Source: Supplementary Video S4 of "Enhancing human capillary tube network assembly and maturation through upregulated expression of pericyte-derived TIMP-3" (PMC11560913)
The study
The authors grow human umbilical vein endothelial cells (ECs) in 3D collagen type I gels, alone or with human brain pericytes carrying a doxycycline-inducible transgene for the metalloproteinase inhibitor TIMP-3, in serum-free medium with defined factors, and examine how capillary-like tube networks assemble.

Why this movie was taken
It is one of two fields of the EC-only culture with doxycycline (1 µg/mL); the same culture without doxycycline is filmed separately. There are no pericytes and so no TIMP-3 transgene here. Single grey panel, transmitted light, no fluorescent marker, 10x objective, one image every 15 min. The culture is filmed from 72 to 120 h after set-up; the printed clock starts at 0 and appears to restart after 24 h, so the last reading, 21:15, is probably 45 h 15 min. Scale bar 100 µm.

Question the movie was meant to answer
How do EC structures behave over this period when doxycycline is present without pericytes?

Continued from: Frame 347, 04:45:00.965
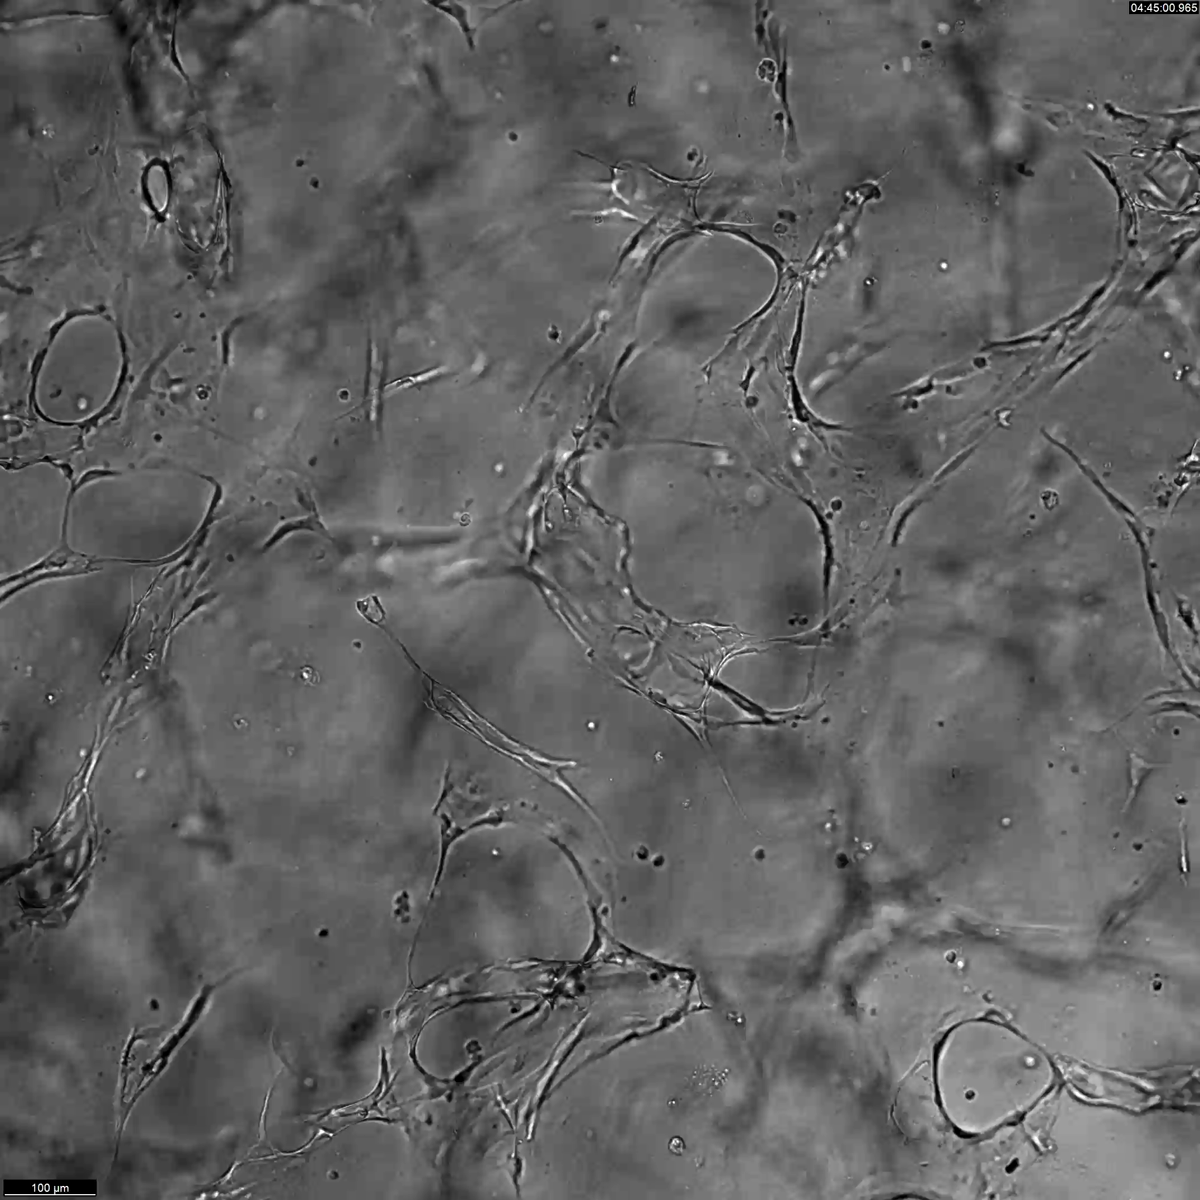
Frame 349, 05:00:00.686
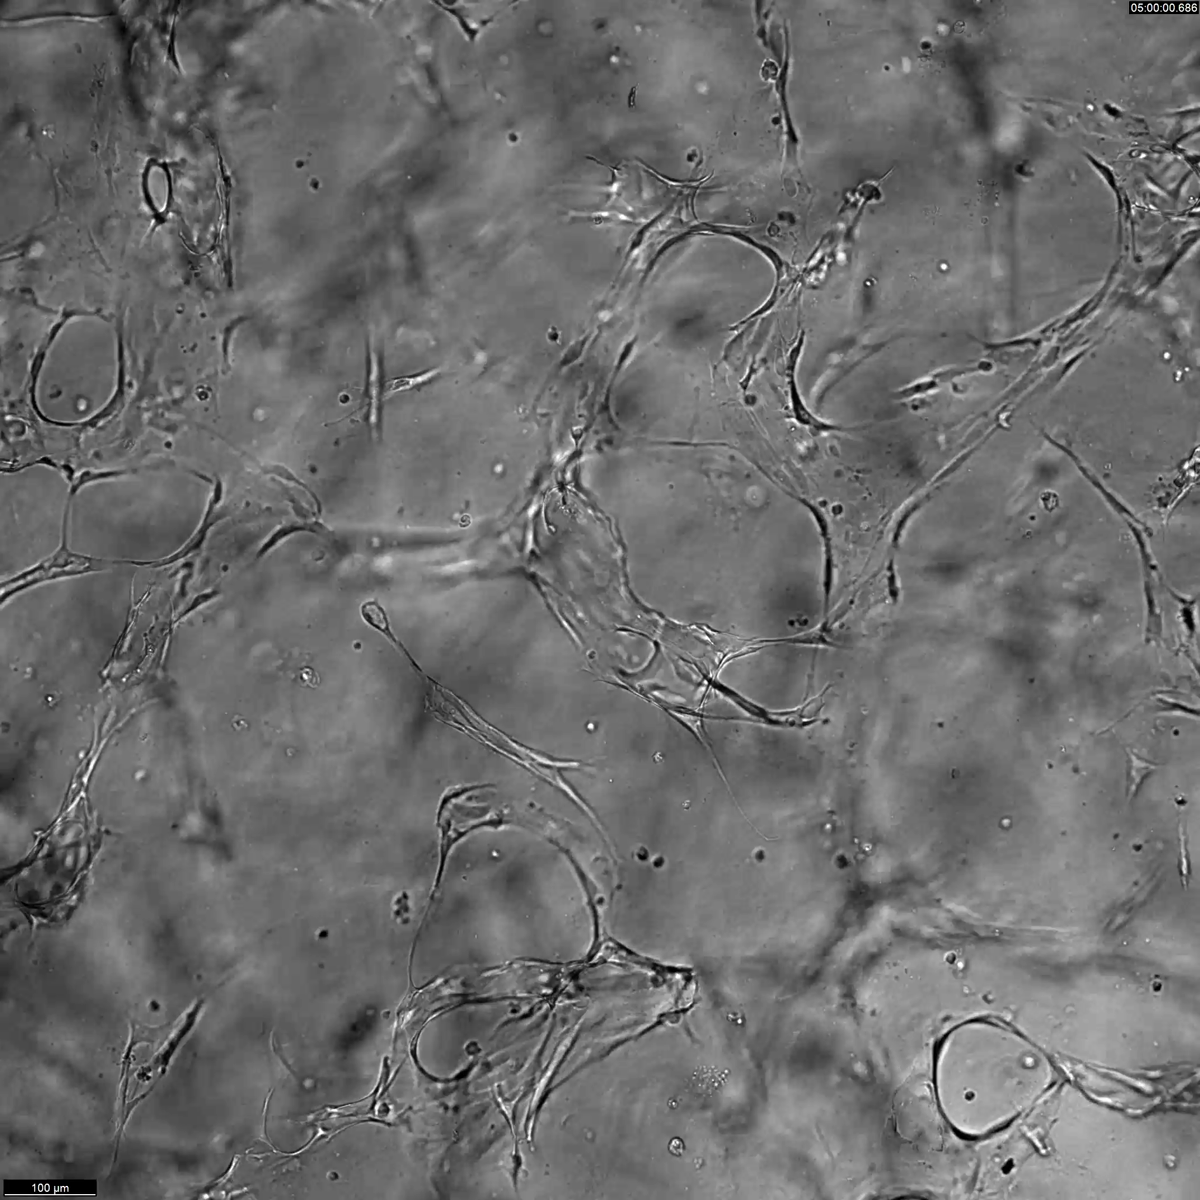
The ECs mainly reshape their free ends over this quarter hour while the larger loops hold, so probing is fast compared with rewiring. Below the central network, the end left by the small loop's lost right wall now spreads into several short fingers, consistent with actin-driven probing after detachment. The long fine process nearby persists and advances slightly. To the right, the parallel-edged cord puts down a short, dark foot beside the faint strand leading to the central network; a secure reconnection is not yet clear.

The arched segment's spiky upper corner folds into a smoother, hooked edge, and the lower network's right tip broadens, probably as protrusions are pulled in and redistributed. The lower end of the long cord near the right edge looks shorter and separated from its neighbour, though a small focus change could contribute. The left oval and lower-right loop persist. Doxycycline-treated ECs therefore remain active, without a visible shift towards collapse or stabilisation.

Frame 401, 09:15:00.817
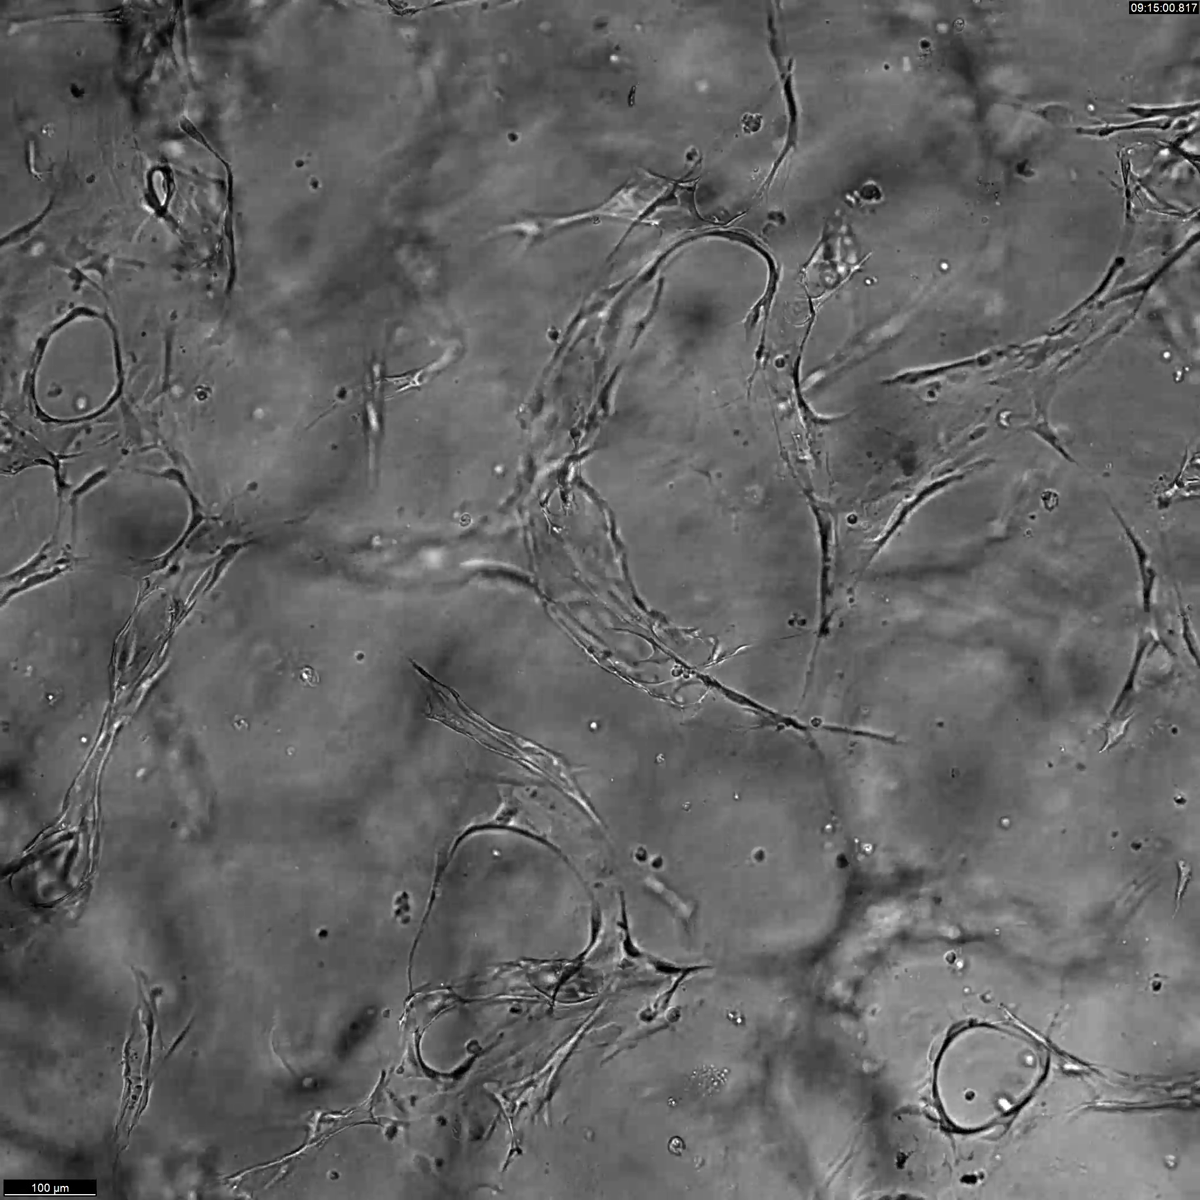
The ECs are merging the central network into one long loop, redirecting cells from cross-links to its rim. The right wall, which I described as open, swings into line with the upper rim and appears nearly continuous, while the thin process crossing the interior withdraws. Below, the forked tip straightens within about two hours into a dark cord that advances steadily outward, and by mid-interval the right wall's lower end reaches or overlaps it. Probably, tension aligns cells along the anchored rim while protrusion and matrix proteolysis drive the tip.

The network also loses reach: the triangle's fine process withdraws early and the loop below the left oval opens. The long parallel-edged cord puts a short arm onto the right wall about three hours in, at roughly 08:00, but lets go within about half an hour and then looks interrupted, so contact alone did not secure it. The recoiled knob is reabsorbed, and the arched segment smooths its hooked corner, while the lower-right loop goes on tightening.

Near the right edge, the respread cell rounds again, then apparently merges with or overlaps an advancing cord tip, so rounding still does not mean death. Under doxycycline, ECs keep invading and reorganising.

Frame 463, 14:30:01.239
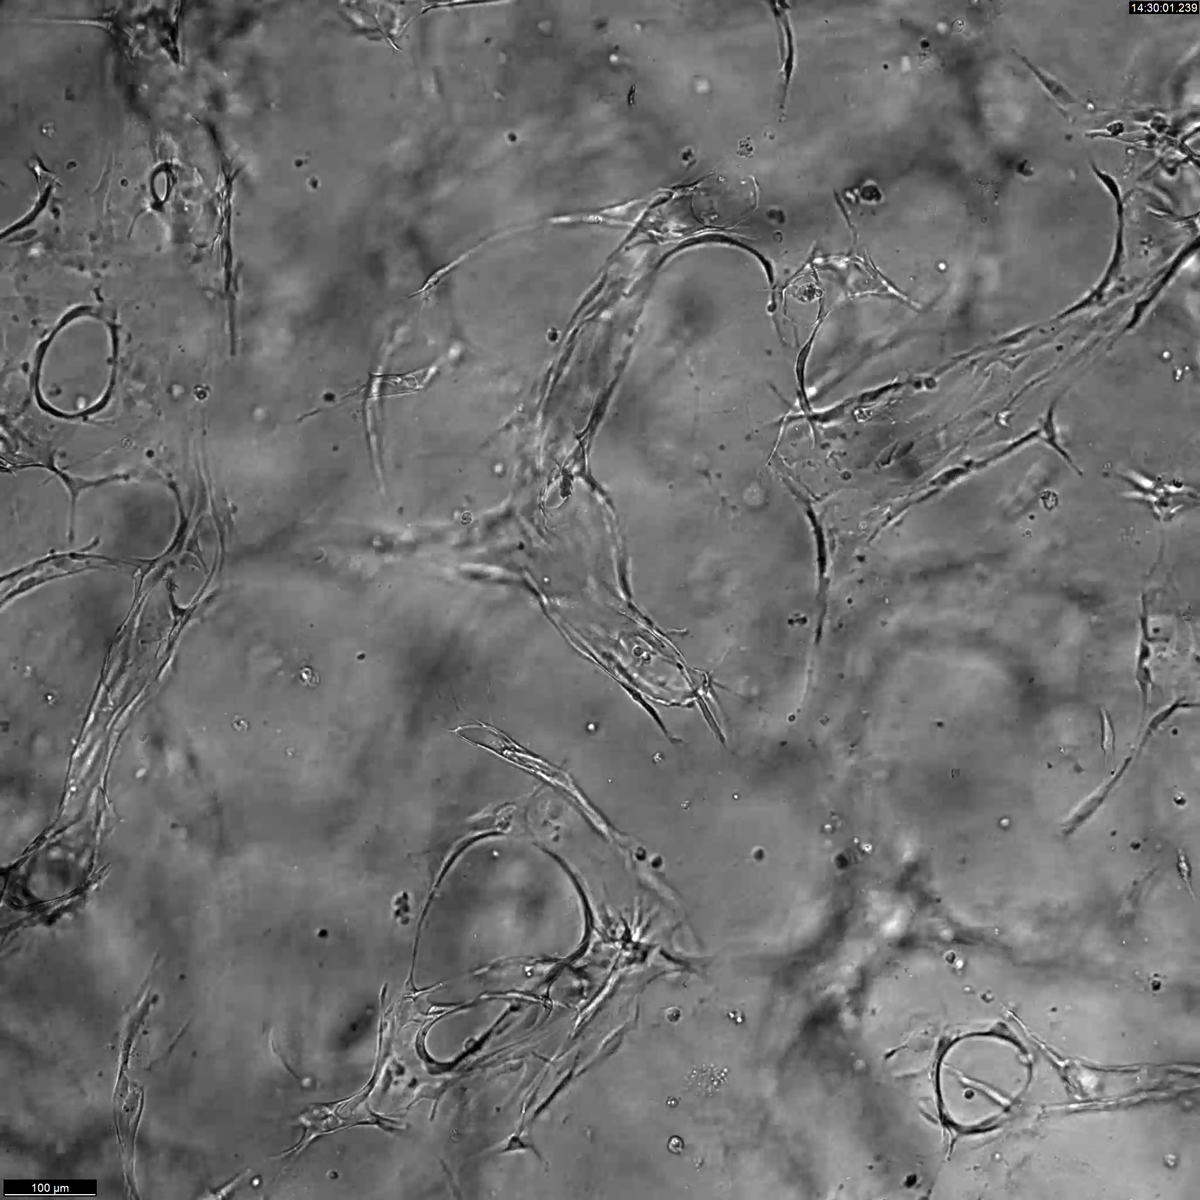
The ECs shift the central network from one large loop towards a compact, parallel-edged branch. The dark outgrowing cord keeps its reach for roughly half the interval, then recoils into a short double tip, so the link I suggested with the right wall did not hold. Behind it, fine internal processes clear and two smooth edges meet at a rounded end. This could be lumen formation, or paired cords drawn together by tension.

The right wall also opens below its arch, but a dark strand along the upper edge of the broadening long cord advances and touches or overlaps the strand beside this gap by about the last third. The upper sprout meanwhile lengthens steadily towards the isolated spindle.

Near the right edge, the small cell that had rounded and overlapped the cord tip comes away as a free spindle, so it had neither died nor merged, while a neighbouring strand extends past it. The left oval and lower-right loop persist but close in, losing about a seventh and a fifth of their enclosed area, and a thin process again crosses the lower-right loop. Under doxycycline without pericytes, even well-advanced sprouts can collapse, yet ECs keep invading and reshaping segments.

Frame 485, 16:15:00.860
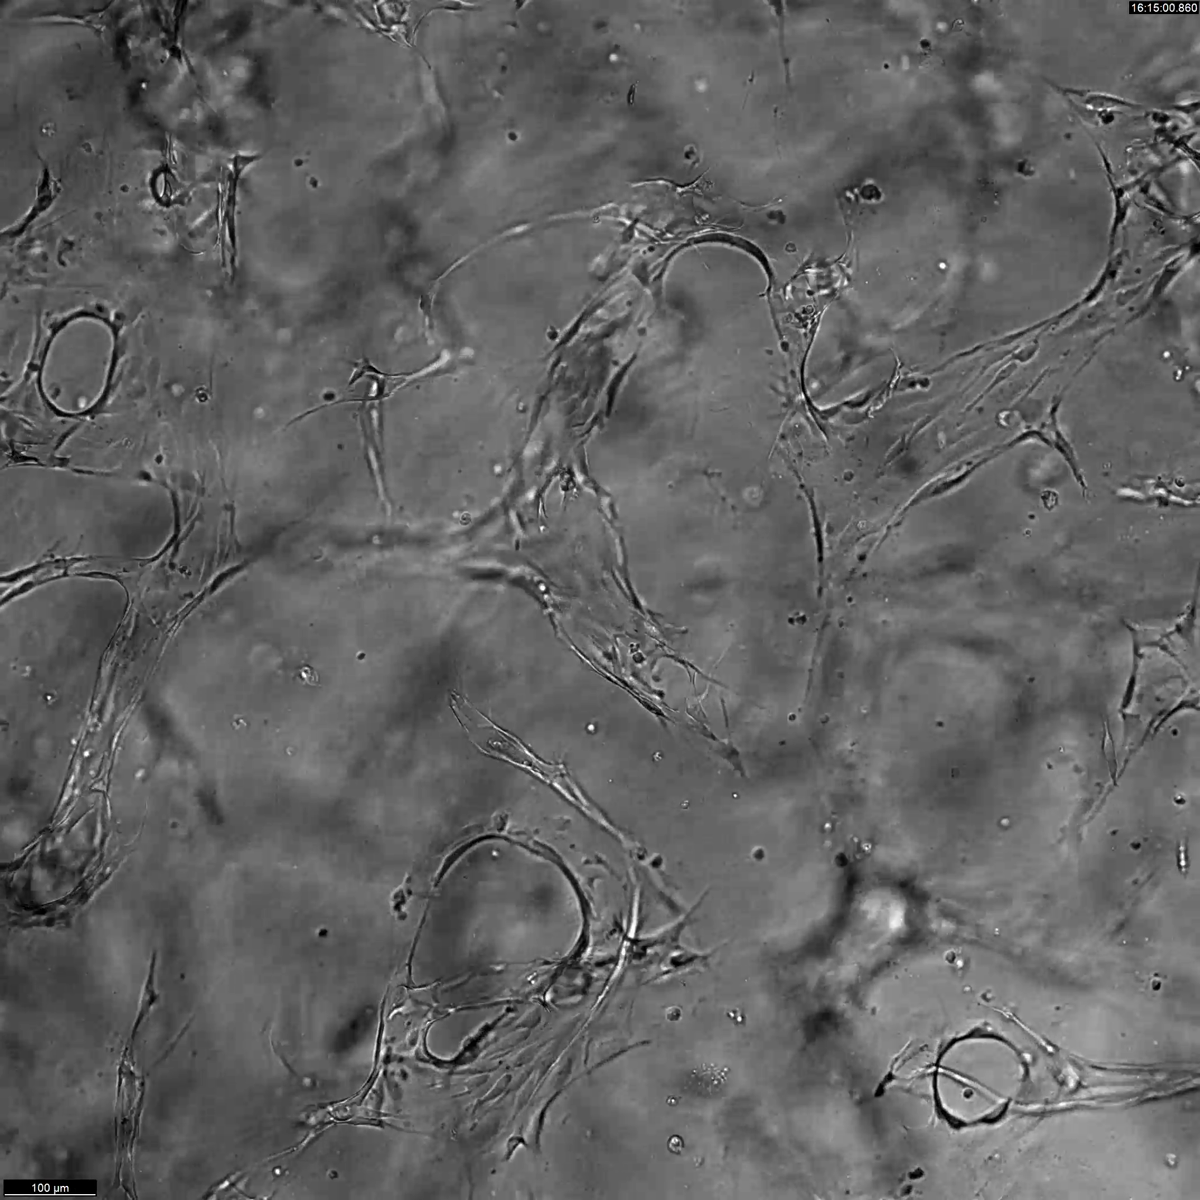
The ECs regain several connections over this interval, mostly by bringing neighbouring ends together. The upper sprout bends down and reaches or overlaps the isolated spindle's arm, so its steady advance probably ended in contact. The long parallel-edged cord now runs into the strand beside the right wall through a smooth hook, strengthening the case for a junction there. The free segment above the lower network also becomes continuous with it, and at left, cells draw the thick cord's corner into a smooth curve towards the central network, as shared tension would.

Near the right edge, the strand and the cord join from about mid-interval around a small angular space, and the free spindle cell touches the cord.

The central branch's rounded end was not a stable closure: it frays into fine processes while a pointed tip extends again, which weakens the lumen reading. Beside the arch, a spread cell pulls in its arms and becomes compact. Under doxycycline, ECs still assemble links late in the culture; whether these last is unproven.

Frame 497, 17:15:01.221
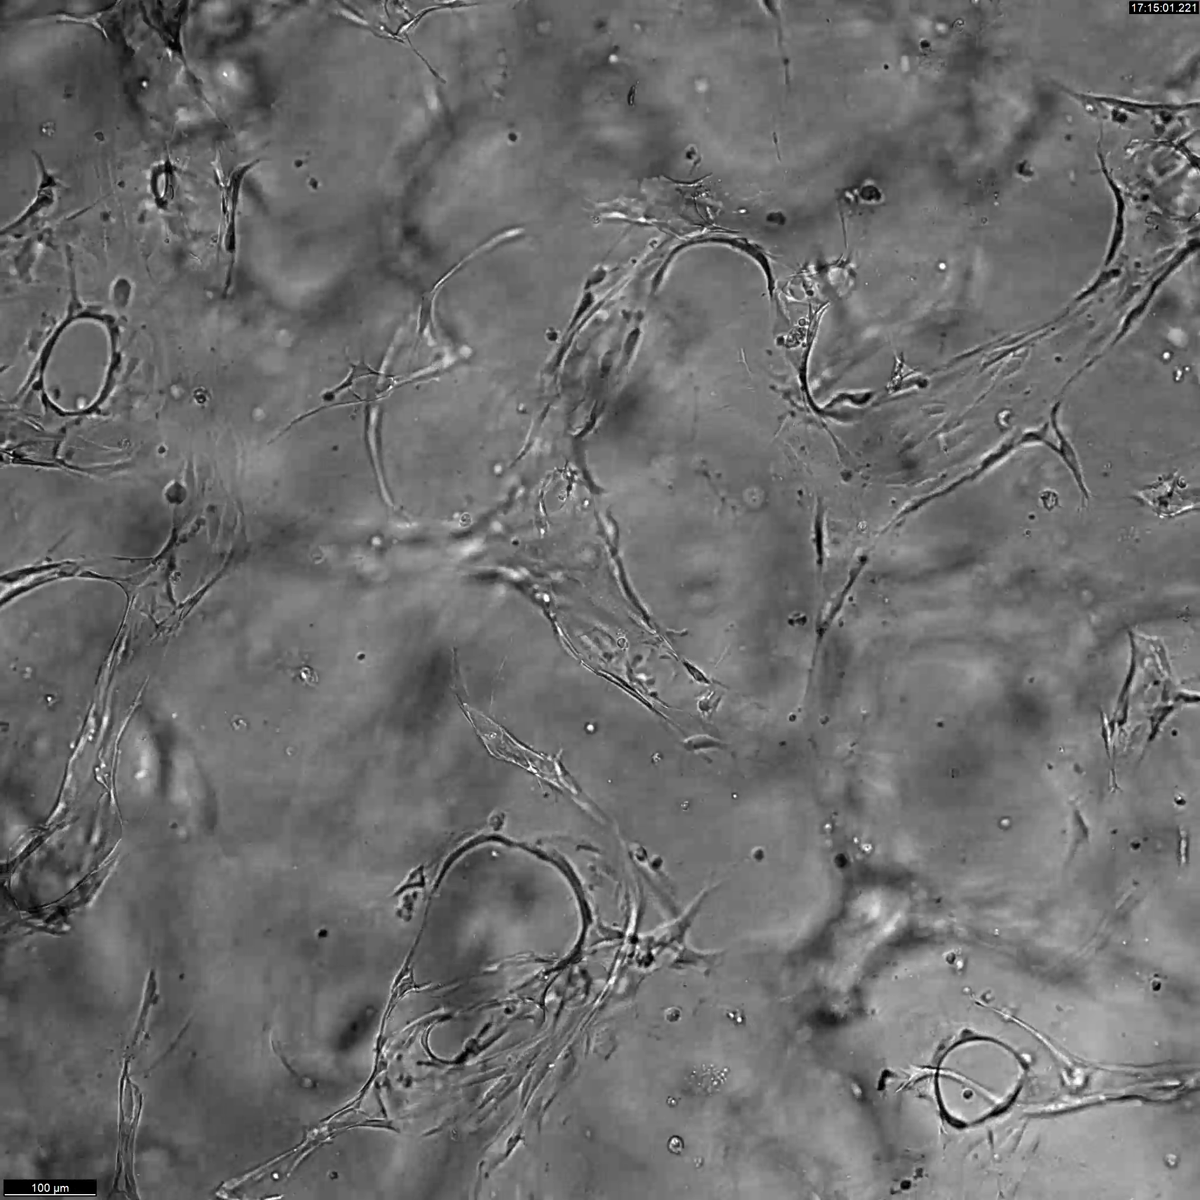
The ECs exchange partners over this hour, and several of the links they had just regained fail. The upper sprout keeps its contact with the isolated spindle but, within about the last half hour, parts from the central network, leaving its curved process on the spindle's side. Probably the pull of a firm new contact broke the weaker rear attachment. At left, the cells' smooth curve towards the central network breaks up and the corner's upper wall withdraws, opening that space; some fading may be focus drift.

On the right, the lower forked cord advances into the vertical strand and forms one continuous line with its lower part, while the upper part shortens into a separate spindle. Near the right edge, the strand's far end is left behind as a small isolated spindle.

The central branch loses its pointed tip, again without a stable end. The left oval, arched segment and lower-right loop hold. Under doxycycline, ECs stay motile, and closed rims outlast spans.

